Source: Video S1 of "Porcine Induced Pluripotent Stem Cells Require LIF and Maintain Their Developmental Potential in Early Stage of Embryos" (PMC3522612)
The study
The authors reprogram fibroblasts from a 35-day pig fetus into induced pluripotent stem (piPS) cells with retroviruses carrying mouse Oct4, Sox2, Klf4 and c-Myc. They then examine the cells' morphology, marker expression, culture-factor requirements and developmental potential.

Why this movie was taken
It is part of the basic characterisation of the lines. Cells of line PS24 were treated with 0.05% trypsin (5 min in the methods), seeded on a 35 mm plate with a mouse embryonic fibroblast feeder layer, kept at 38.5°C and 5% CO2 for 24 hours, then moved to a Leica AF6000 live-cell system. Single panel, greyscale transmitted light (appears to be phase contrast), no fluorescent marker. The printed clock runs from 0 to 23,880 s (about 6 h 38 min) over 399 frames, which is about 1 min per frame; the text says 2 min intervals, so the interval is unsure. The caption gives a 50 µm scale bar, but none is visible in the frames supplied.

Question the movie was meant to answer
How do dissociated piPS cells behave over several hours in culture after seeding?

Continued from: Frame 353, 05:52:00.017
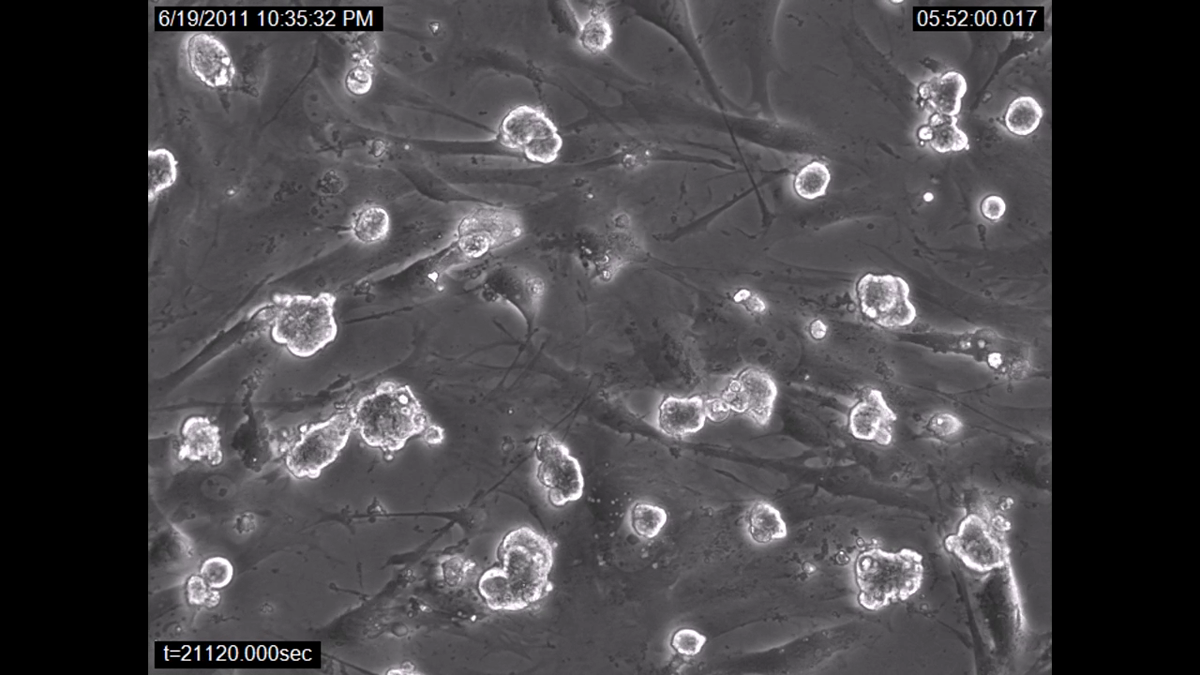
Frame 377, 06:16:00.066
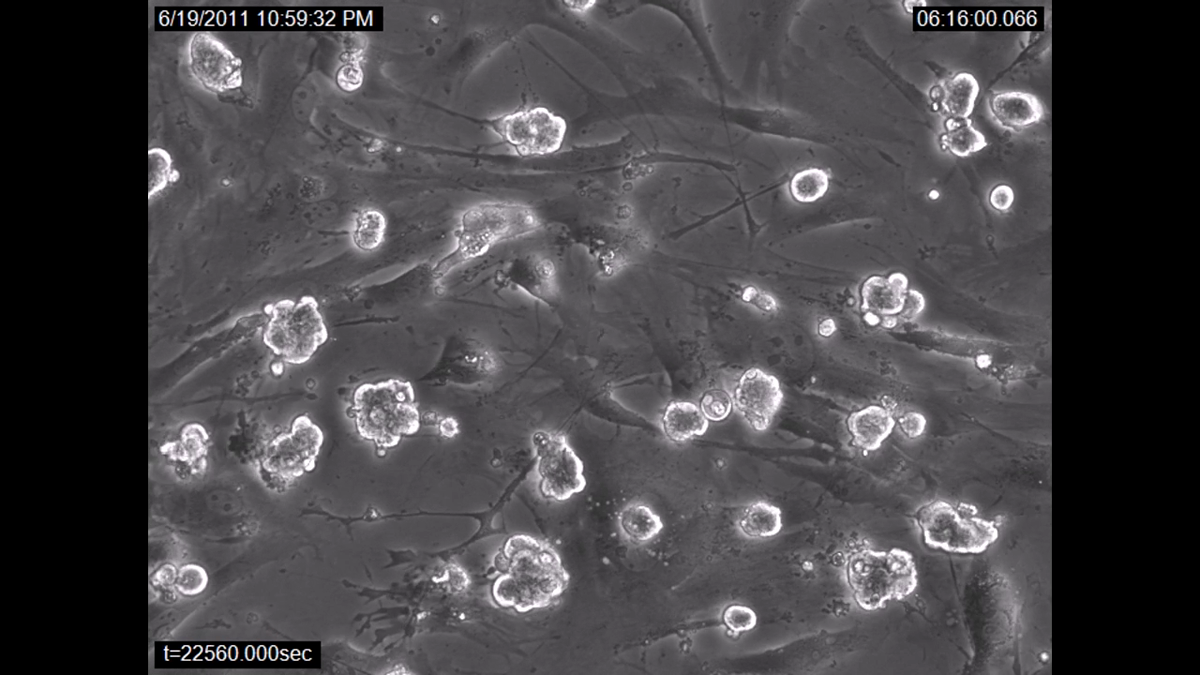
The piPS groups remain cohesive, but new contacts keep failing where grip or feeder support changes. The triangular left group's bridge to the large cluster parts between 5:56 and 5:58, its second failure, so repeated touching has not made that junction secure. At lower right, the blocky group swings broadside and leaves the adjacent feeder by about 6:04 as that feeder loses its bright edge and darkens, probably relaxing or flattening after release.

At right, the pointed dim single abruptly rounds up between 6:07 and 6:09, then lies against its neighbour by 6:16, so its spreading lasted only about half an hour. That neighbour had already drawn in most of its knobs by 6:04. The plaque above and left of centre stays flat.

In the centre, the linking cell becomes round and thin-rimmed with a clear interior and granules by 6:08. It is probably the single that docked at 4:39, which already held a dense body inside a clear ring from about 0:41, so the clear zone is long-standing: a vacuole, a cell enclosed in another or slow swelling could make it. The rounded right-hand group separates into several lobes, one flatter, with bright beads alongside: loosening or blebbing, without evidence of division.

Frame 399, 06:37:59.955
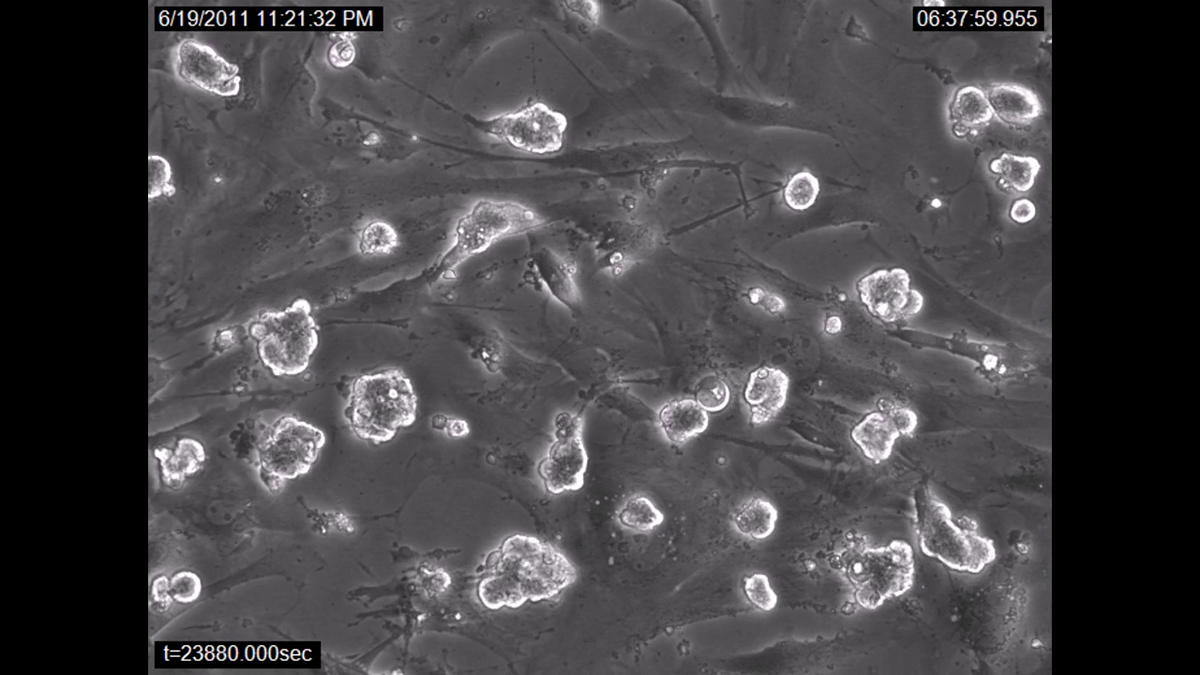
The piPS cells end the movie still exchanging neighbours. At upper right the two touching bodies part between 6:22 and 6:25; the upper one then presses against the oval group by 6:38, while the lower moves toward a round single.

Elsewhere cohesion strengthens: the large left cluster draws in its lobes, the rounded right-hand group gathers its beads, and the triangular group rounds up. The feeders still impose forces. The branched process beside the lower-centre group disappears within about four minutes by 6:27, as that group stretches into a chain toward the feeder above, probably pulled by recoil. The lower-right group tapers to a point along a feeder strand.

In the centre, the clear, thin-rimmed cell widens by roughly a quarter over the last half hour and loses its upper partner, which favours swelling over a transient bleb. The plaque above and left of centre ends elongated and flat, so durable spreading is possible here, if rare.

Over 6.6 hours, then, this movie shows encounter, reversible adhesion, compaction, cell loss and a few divisions of solitary cells. Most large groups arose by meeting and merging, so clustering here owes more to encounter than to proliferation.

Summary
Pluripotent cells cohere, generally through E-cadherin junctions coupled to contractile actomyosin, while integrins grip matrix and feeders. In this movie, the piPS cells begin as many round singles among small clusters. Within 20–40 minutes the clusters compact, probably as adhesion widens contacts and cortical tension shortens free surfaces. From about 0:54, groups also grow by encounter. Below the centre, two singles touch by 2:32, share a two-lobed outline by 2:43 and form a smooth oval by 2:55; at lower centre, three bodies link by 3:09 and become one mass. Solitary cells also divide: one at right cleaves into equal halves at 1:53–1:55, and three others probably do so at 2:21–2:23, 2:53–2:55 and 3:10–3:12. Sisters re-adhere within minutes. Contacts can fail: the triangular left group's bridge to the large cluster parts by 5:10 and again by 5:58. Most footholds are brief, such as the right-hand group's wedge from 3:56 to 4:31, but one group above and left of centre flattens by 4:05 and stays spread to the end. Many lobed or beaded groups recover, though some cells fragment. By 6:38 there are about half as many small objects, nearly twice as many large ones, and the typical footprint has doubled.

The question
The movie answers this largely. From 24 to about 31 hours after seeding, piPS cells meet, adhere and compact into groups, while some also separate, bleb, divide or apparently die. The clearest evidence is the merger at 2:32–2:55, the division at 1:53–1:55, the contrast between 0:00 and 6:38, and the failed bridge at 4:51–5:10 and 5:49–5:58. The fall in visible singles has several causes: joining, death and movement out of view. Division is too infrequent to explain the large groups, though mitoses inside thick groups could be hidden. The pair from 2:55 fragments from 4:08; in dissociated human embryonic stem cells, too, only a minority divide and many daughters die, while density favours contact and survival (PMC4110749). The first 24 hours, molecular mechanism and clonality remain untested.

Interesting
1. Feeders may assemble and separate groups mechanically. As a feeder sheet snaps back at 2:38–2:39, one group jumps more than its own width within a minute while its neighbour shifts the other way. I am fairly confident of traction there; the slower glide of the left-edge group at 4:55–5:03 could be crawling. Labelled feeders with traction-force imaging, or feeder-free matrix, would test it.

2. Sister cells reunite into what looks like one cell. The right-hand daughters separate at 1:55 and are compact by 2:45; the central pair closes by 3:05. Re-adhesion is my preferred reading, with failed cytokinesis the alternative. Nuclear and membrane labels would decide, and would show how many "singles" are really doublets.

3. Severe surface disruption can be reversible. The lower-right group is ragged from 3:25 and beaded at 4:51, yet draws in most beads by 5:27. Recovery is clear; whether beads are blebs, loose cells or debris is not. Membrane and caspase reporters, with ROCK or myosin inhibition, would separate blebbing from apoptosis.

4. A central cell holds a dense body inside a clear ring from about 0:41, and is probably the one that widens by roughly a quarter at the end. A vacuolated or slowly swelling cell is my preferred reading, with low-to-moderate confidence; one cell enclosed in another is possible. Membrane and nuclear labels and a permeability dye would distinguish these.

